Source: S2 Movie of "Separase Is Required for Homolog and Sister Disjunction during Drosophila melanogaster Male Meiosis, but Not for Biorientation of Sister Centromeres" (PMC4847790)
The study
The authors deplete subunits of the separase complex only in spermatocytes and follow the two meiotic divisions in fixed and living testis preparations. Separase is a protease known for cleaving cohesin; THR (three rows) is one of its partner subunits in flies. In fly males, homologous chromosomes are held together by an alternative system without recombination.

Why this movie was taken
It shows living spermatocytes with THR depleted by transgenic RNAi (thr-RNAi), to be compared with a separate control movie (S1 Movie) without depletion. Cysts were released from dissected pupal or adult testes into culture medium. Green is EGFP-tubulin (microtubules, spindles); magenta is His2Av-mRFP (histone, chromatin). Single panel, spinning disc confocal, 60x objective; stacks of 24 planes 1 µm apart, one per minute. The printed clock runs from 0 to 165 min. Scale bar 10 µm. Whether frames are projections is not stated for the movie.

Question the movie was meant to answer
How do chromosomes, spindles and cell division behave during the first and second meiotic divisions when THR is depleted?

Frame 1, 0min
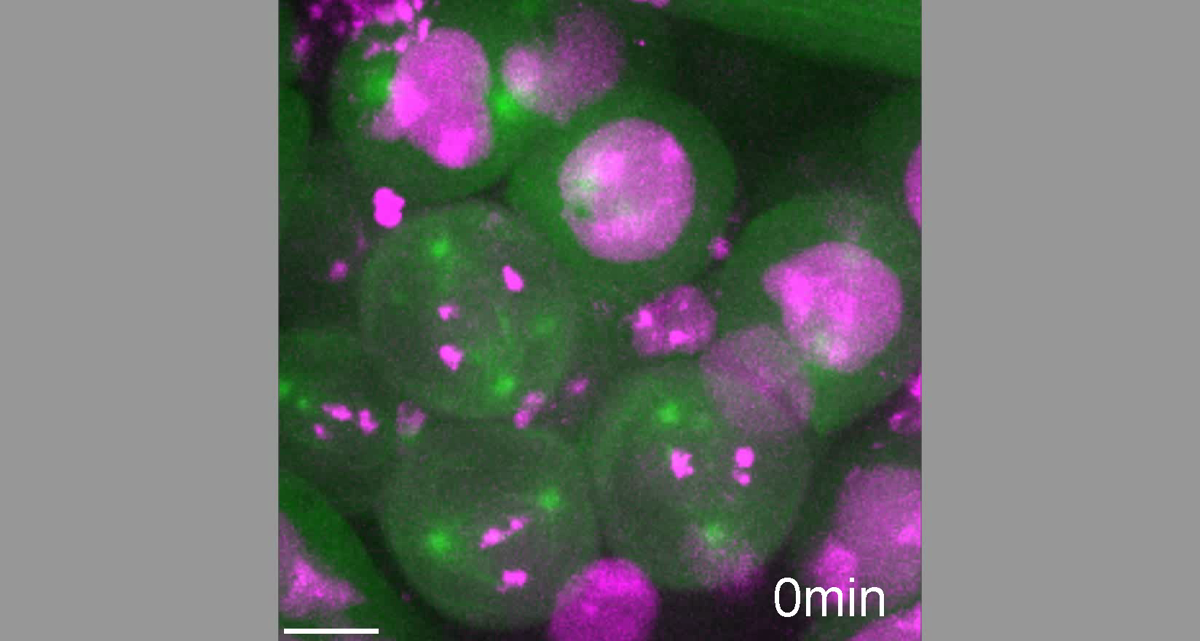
These are primary spermatocytes, the large cells that enter meiosis in synchronous cysts and normally divide twice, without intervening DNA replication, to give four haploid spermatids. In fly males, a recombination-independent system conjoins homologs into bivalents (X-Y, 2, 3 and the tiny 4), while cohesion factors hold sister chromatids together. Normally, homologs part in anaphase I and sisters in anaphase II. Separase, with its partner THR, is the candidate protease for releasing these links, and THR depletion tests which division needs it and whether spindle and cytokinesis cycles continue without it.

Several cells have already entered meiosis I. In the three large central cells, His2Av marks a few compact, separate masses, the expected appearance of condensed bivalents, and EGFP-tubulin marks two asters at opposite sides of each cell. The masses lie scattered between the poles, most nearly aligned in the lowest cell, so these cells are probably in prometaphase I or approaching metaphase I, before any chromosome separation. A smaller profile beside them looks similar. Three neighbouring spermatocytes still have a large nucleus filled with diffuse His2Av, with denser patches inside that are probably chromosome territories starting to condense, so they are probably in late prophase. Large nuclei at the cyst's edge may be somatic. Nothing yet distinguishes these cells from normal ones, as expected if THR acts only at anaphase.

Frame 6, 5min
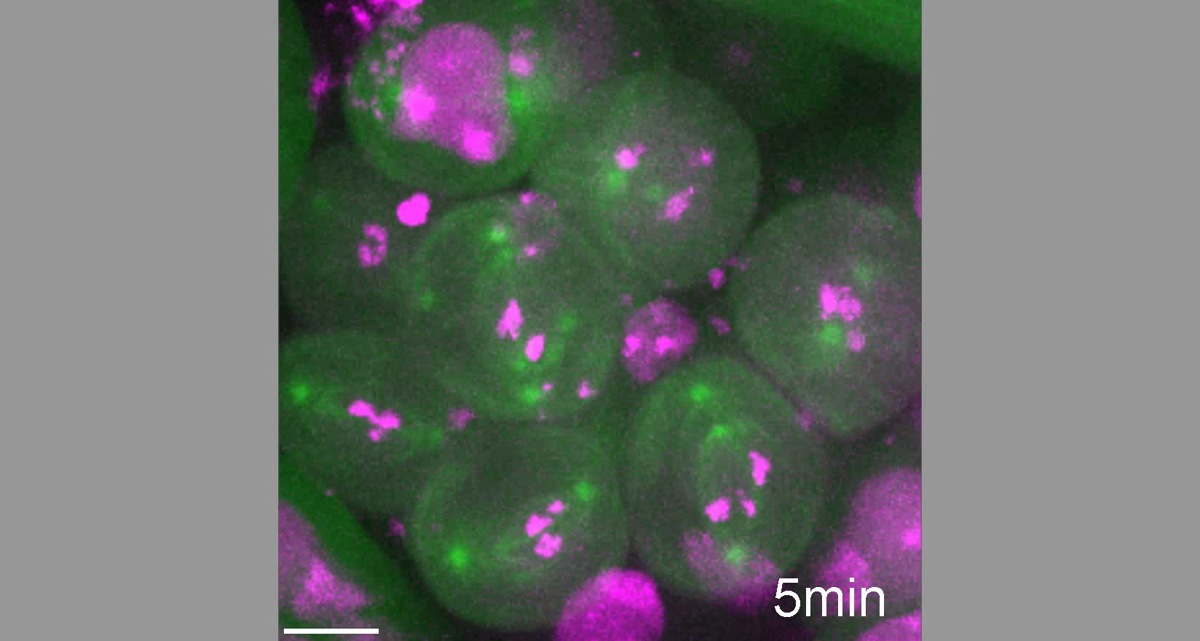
Two more spermatocytes enter prometaphase I, one shortly after the other. In the right-hand cell, the diffuse nuclear His2Av fades over the first 2 to 3 min, and in the upper cell between about 2 and 5 min, leaving a few compact masses. This is too fast for condensation alone. Soluble His2Av probably escapes as the nuclear envelope becomes permeable, exposing chromosomes already condensed; the cytoplasmic His2Av haze rises by roughly 40% in both cells as the nuclear haze falls, and the tubulin-poor nuclear area is lost. The upper-left cell's nucleus is only starting to fade at 5 min.

In the cells that were ahead, the scattered masses draw closer together between the asters, most clearly in the central and lowest cells, as expected when spindle microtubules capture bivalents and pull them toward the equator. No masses have parted to the poles, so the anaphase linkage question remains untested. Entry, condensation and congression look possible despite THR depletion.

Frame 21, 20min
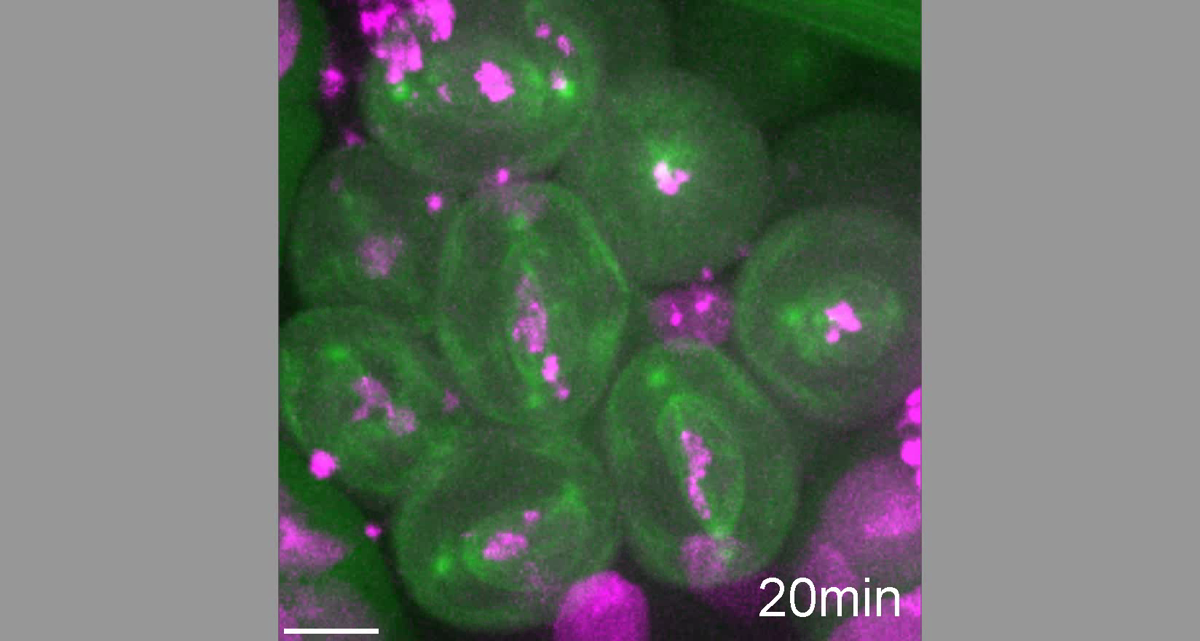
The two leading spermatocytes, central and lower-right, appear to enter anaphase I, but their homologs do not part cleanly. Their bivalents gather into one compact group by about 10 to 15 min, so capture and congression succeed without normal THR levels. Then, between 15 and 18 min, the His2Av mass stretches along the pole-to-pole axis, and by 20 min it is a dimmer, ragged band still bridging mid-spindle. Two sets moving to opposite poles would be expected of normal homologs by about this stage. Spindle forces are probably pulling on bivalents whose links persist, which would implicate THR in homolog separation, but slow separation remains possible.

The lowest and left-hand cells also show more diffuse chromatin, perhaps early decondensation, suggesting that meiotic exit proceeds regardless. No cleavage furrow is visible yet.

The upper-left spermatocyte loses its diffuse nuclear His2Av by 8 min, then gathers its bivalents between two asters by 20 min, a few minutes behind its neighbours.

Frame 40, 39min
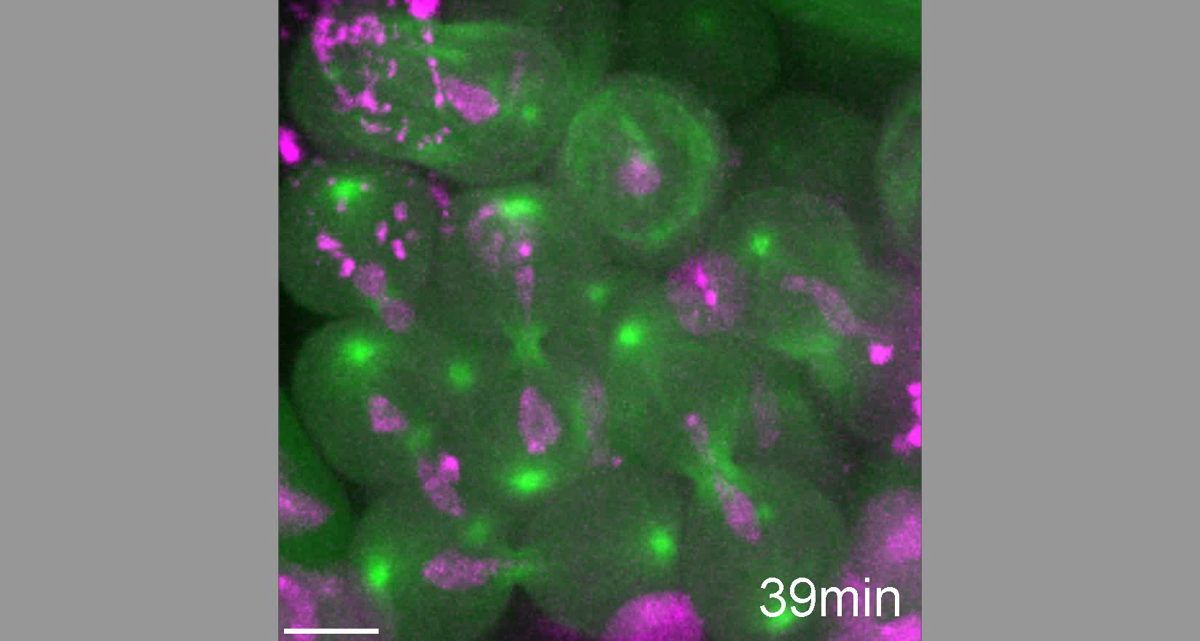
The leading spermatocytes leave meiosis I and cleave although their chromosomes never separate into two clean sets. In the central cell, microtubules bundle into a central spindle by 26 min, then pinch to a narrow waist by 33 to 39 min. The bridging chromatin is caught in the waist, leaving a thin wedge on one side and a larger mass on the other. In the lowest cell nearly all visible chromatin lies on one side, with a tail in the furrow; the lower-right cell's mass still spans its midzone. Slow separation now looks unlikely: homolog linkage probably persists while cytokinesis proceeds independently, squeezing or tearing the chromatin. The round nucleus above the central cell's pole is probably an overlying somatic cell, not a segregated set.

The right-hand spermatocyte repeats the sequence, its compact group stretching into a band by 28 min. The two upper cells' chromatin turns diffuse by 34 to 37 min. These exits come roughly 26 to 32 min after envelope permeabilisation, so the cell-cycle timer still runs.

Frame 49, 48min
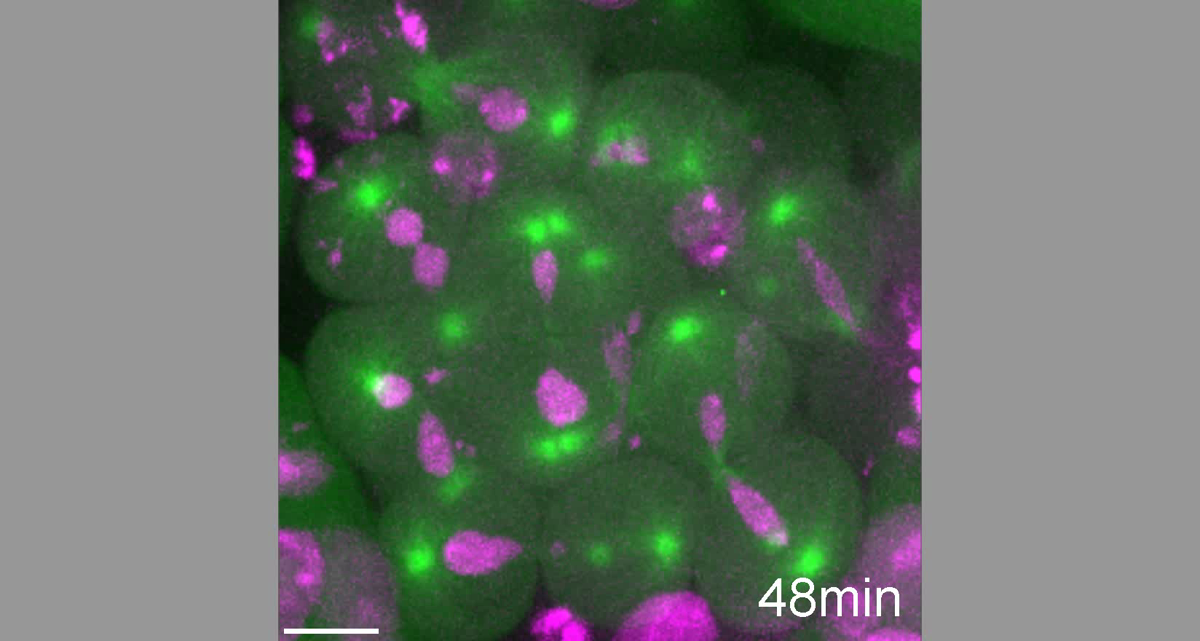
The spermatocytes leave meiosis I and prepare for meiosis II, although their chromatin was divided unequally. In the central cell, the bundled central spindle fades to a thin remnant by 44 to 46 min and is hardly visible at 48. The chromatin tail on the smaller side shortens, leaving a small teardrop and a larger mass with no visible bridge, so the strand has probably broken or been severed, though a fine thread could be missed. Both masses become smoother and brighter, consistent with nuclear re-formation.

At the same time, each pole of this cell resolves into two tubulin foci, clearly by 44 min above and 48 min below. Their centriole pairs are probably separating to supply the two poles of each meiosis II spindle, so the centrosome cycle runs on without normal homolog separation.

The upper-left spermatocyte also cleaves: its central spindle pinches from about 43 min with one tailed nucleus on one side and no recognisable nucleus on the other, although debris partly covers that daughter. The lowest cell likewise keeps nearly all visible chromatin in one daughter; only a tiny His2Av body, probably a fragment, appears past the furrow at 47 to 48 min in the other, which retains its aster. The left-hand masses form abutting round or tapered nuclei, and the lower-right pair stays joined through a narrow waist.

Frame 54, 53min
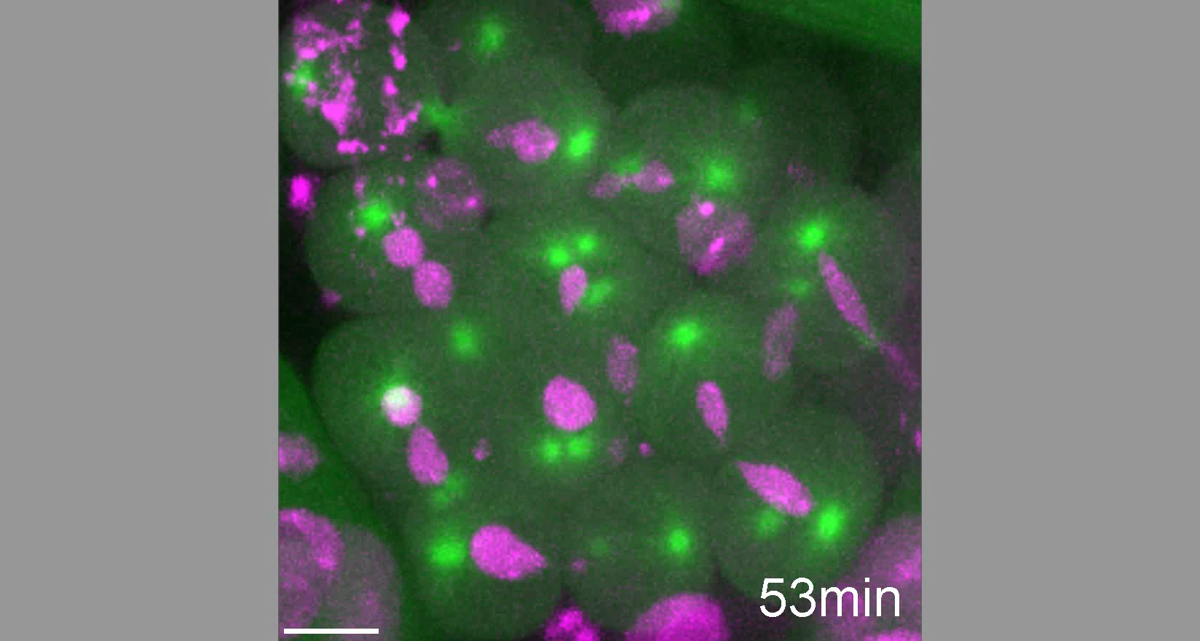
The spermatocytes are completing meiosis I and entering the short interkinesis before meiosis II, with the unequal chromatin packages now settling into nuclei. In the central cell the small teardrop shortens and the large mass becomes a smooth oval. The lowest cell's nucleus also draws in much of its tail. Spindle tension is probably gone and nuclear envelopes are probably re-forming around whatever chromatin each daughter received.

The lower-right pair still has a tubulin thread joining its two masses at 48 min, but loses it and shows a gap between tapered ends by 53 min. Its last central-spindle microtubules have probably disassembled, although a thin chromatin fibre could remain below detection.

The upper spermatocyte, until now seen nearly end-on down its spindle, tips into side view and shows that the defect recurs: by 50 min its chromatin is a dumbbell across a tubulin-rich midzone, without two clean sets. The stretching itself may have begun before this view revealed it.

The central cell's paired centrosomes stay close, about 2 µm apart, and separate only slightly. A second focus appears near the lower-right pole, so centrosome preparation for meiosis II probably continues there too, but no meiosis II spindle has formed.

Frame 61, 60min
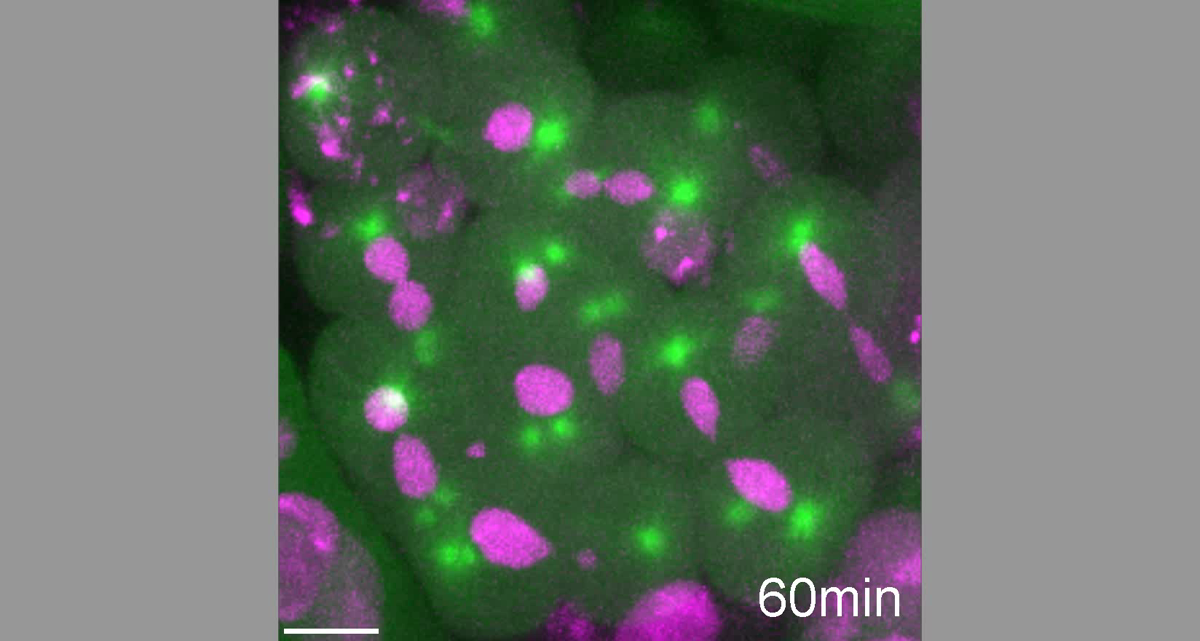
The spermatocytes remain in interkinesis, the later ones now reaching the state of the leaders. In the upper-left spermatocyte, the nucleus draws in its tapered tail and becomes round by 59 to 60 min, consistent with chromatin relaxing inside a re-forming envelope once spindle pulling ends. Two late cells finish the same abnormal exit. The dumbbell beside it loses most of its midzone tubulin as its lobes become two unequal ovals that still touch. In the far-right cell, the long strand resolves into two tapered nuclei with a very narrow junction. The left-hand pair also stays in contact, and the lower-right nuclei keep pointing toward each other across their gap, so residual chromatin threads may remain.

Centrosome preparation continues: a focus near the central cell stretches into a doublet, and the central cell's pairs part slightly further. With His2Av still filling smooth nuclei and no new spindle visible, these cells have probably not entered meiosis II.

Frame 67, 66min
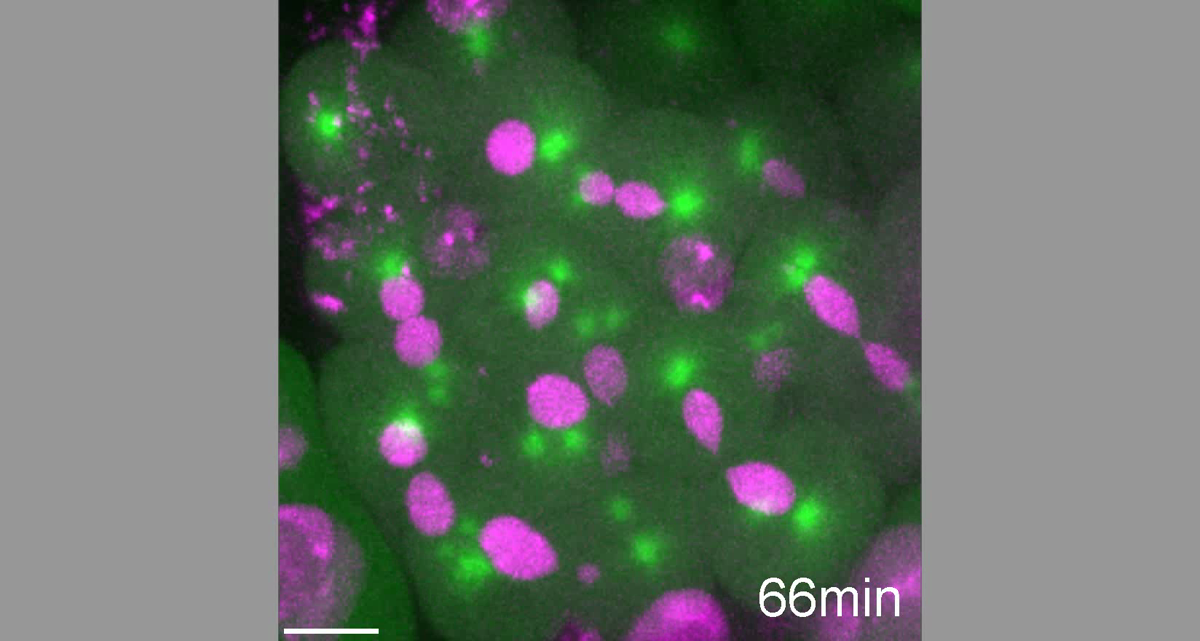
The spermatocytes stay in interkinesis, and the main progress is in their centrosomes. The lower aster of the left-hand pair becomes a doublet, the far-right cell's aster becomes lobed, and the central cell's foci move slightly further apart, to about 4 µm. In the lowest cell, the daughter that received almost no visible chromatin still has one bright aster. A dimmer focus comes into view nearby at 65 min, already about 5 µm away and at the end of a dim, deeper nuclear pair, so it is probably that cell's pole and not a product of splitting.

The nuclei change little. The far-right pair shortens and rounds while keeping its thin junction, and the left-hand and upper pairs remain in contact, so chromatin links may outlast the spindle that stretched them. The lower-right nuclei still taper toward each other.

His2Av remains confined to smooth nuclei, with no condensed masses or new spindles, so meiosis II has not visibly begun and sister separation remains untested.

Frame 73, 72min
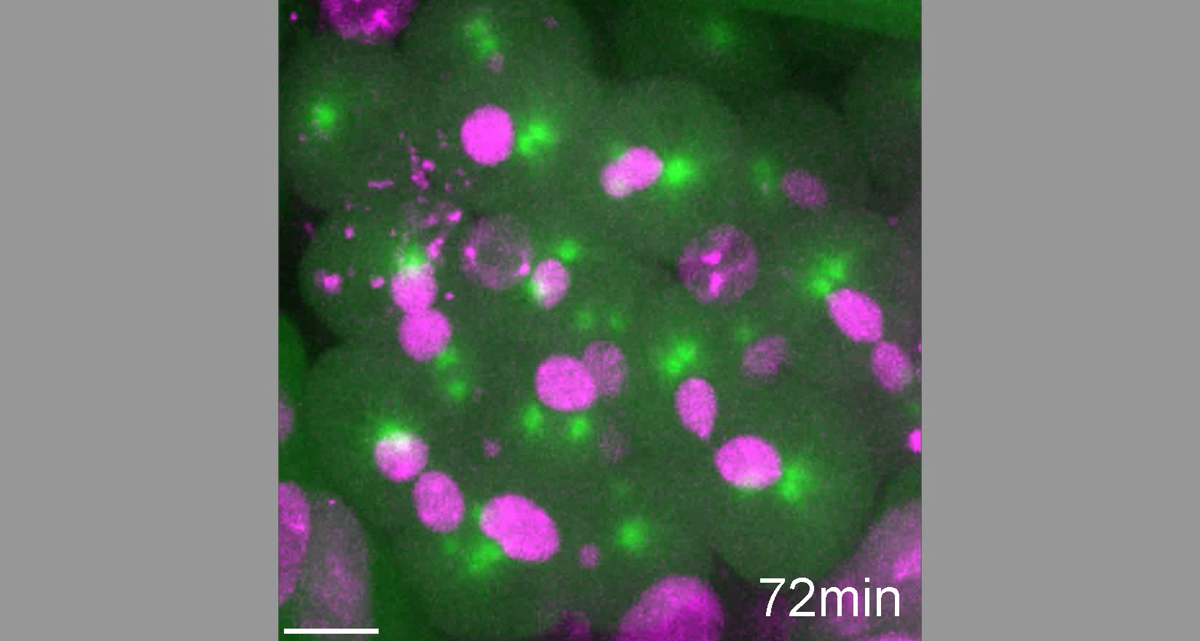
The spermatocytes are still in interkinesis, with more centrosomes separating while the nuclei change little. The upper pair seems to draw together between 66 and 69 min and then overlap as one compact body, its long axis swinging at the same time. The two nuclei are probably tilting so that one lies over the other, so this gives no sign of chromatin recoiling or passing between daughters. In the lower-right pair, the larger nucleus looks more oval while its partner stays tapered, but a tip is only partly hidden and tilt could account for that too.

Beside the central cell's large nucleus, a dimmer pair that has been partly in view since the end of meiosis I comes clearly into focus at 69 to 70 min, its tips facing each other and nearly joined by a fine thread. They probably belong to another, deeper cell with the same defect.

The aster above the lower-right pair resolves into a doublet by about 71 to 72 min, and the upper-left cell's aster becomes lobed. Smooth nuclei and absent spindles still argue against meiosis II entry.

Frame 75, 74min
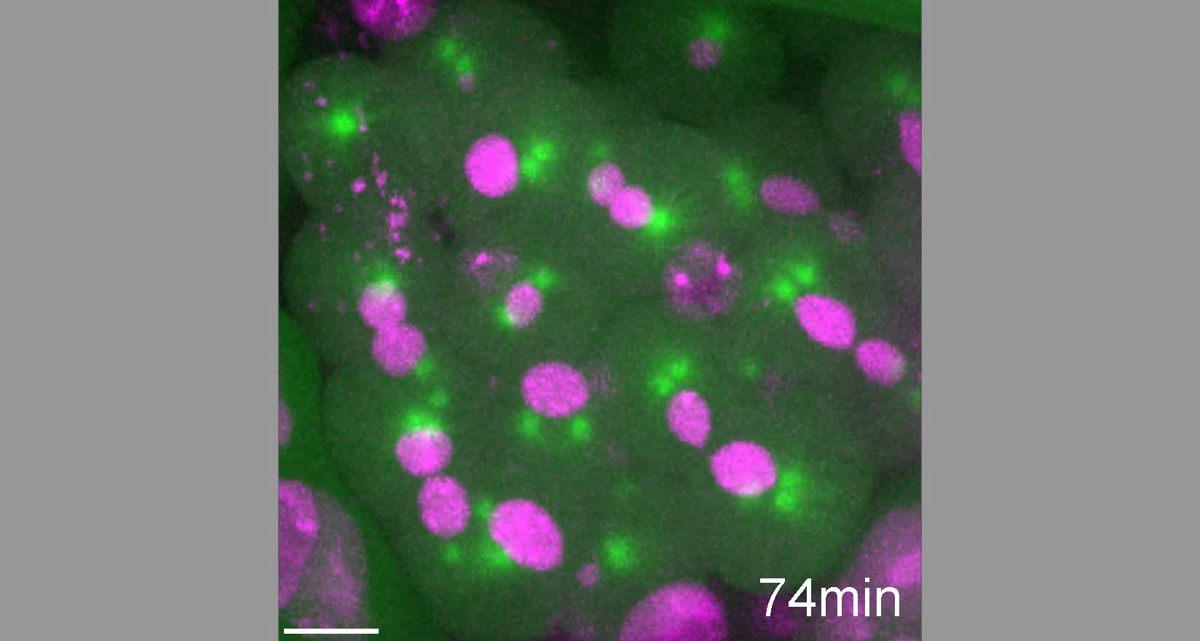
The spermatocytes are still in interkinesis, and their centrosomes continue preparing the next set of spindle poles. In the far-right cell, the aster beside the larger nucleus resolves from a lobed cluster into two foci by 74 min, and the doublets at both ends of the lower-right pair become clearer. The central cell's small nucleus now lies between two foci on nearly opposite sides, while the foci of its large sister remain together on one side. Centrosomes can thus probably migrate around even a nucleus with an abnormal chromatin share. In the lowest cell, the chromatin-poor daughter still shows a single aster.

The upper pair swings back into view as two round, touching nuclei by 74 min. Their continued contact still permits a residual chromatin link but does not prove one.

His2Av remains confined to smooth nuclei and no spindle has assembled, so sister separation remains untested.

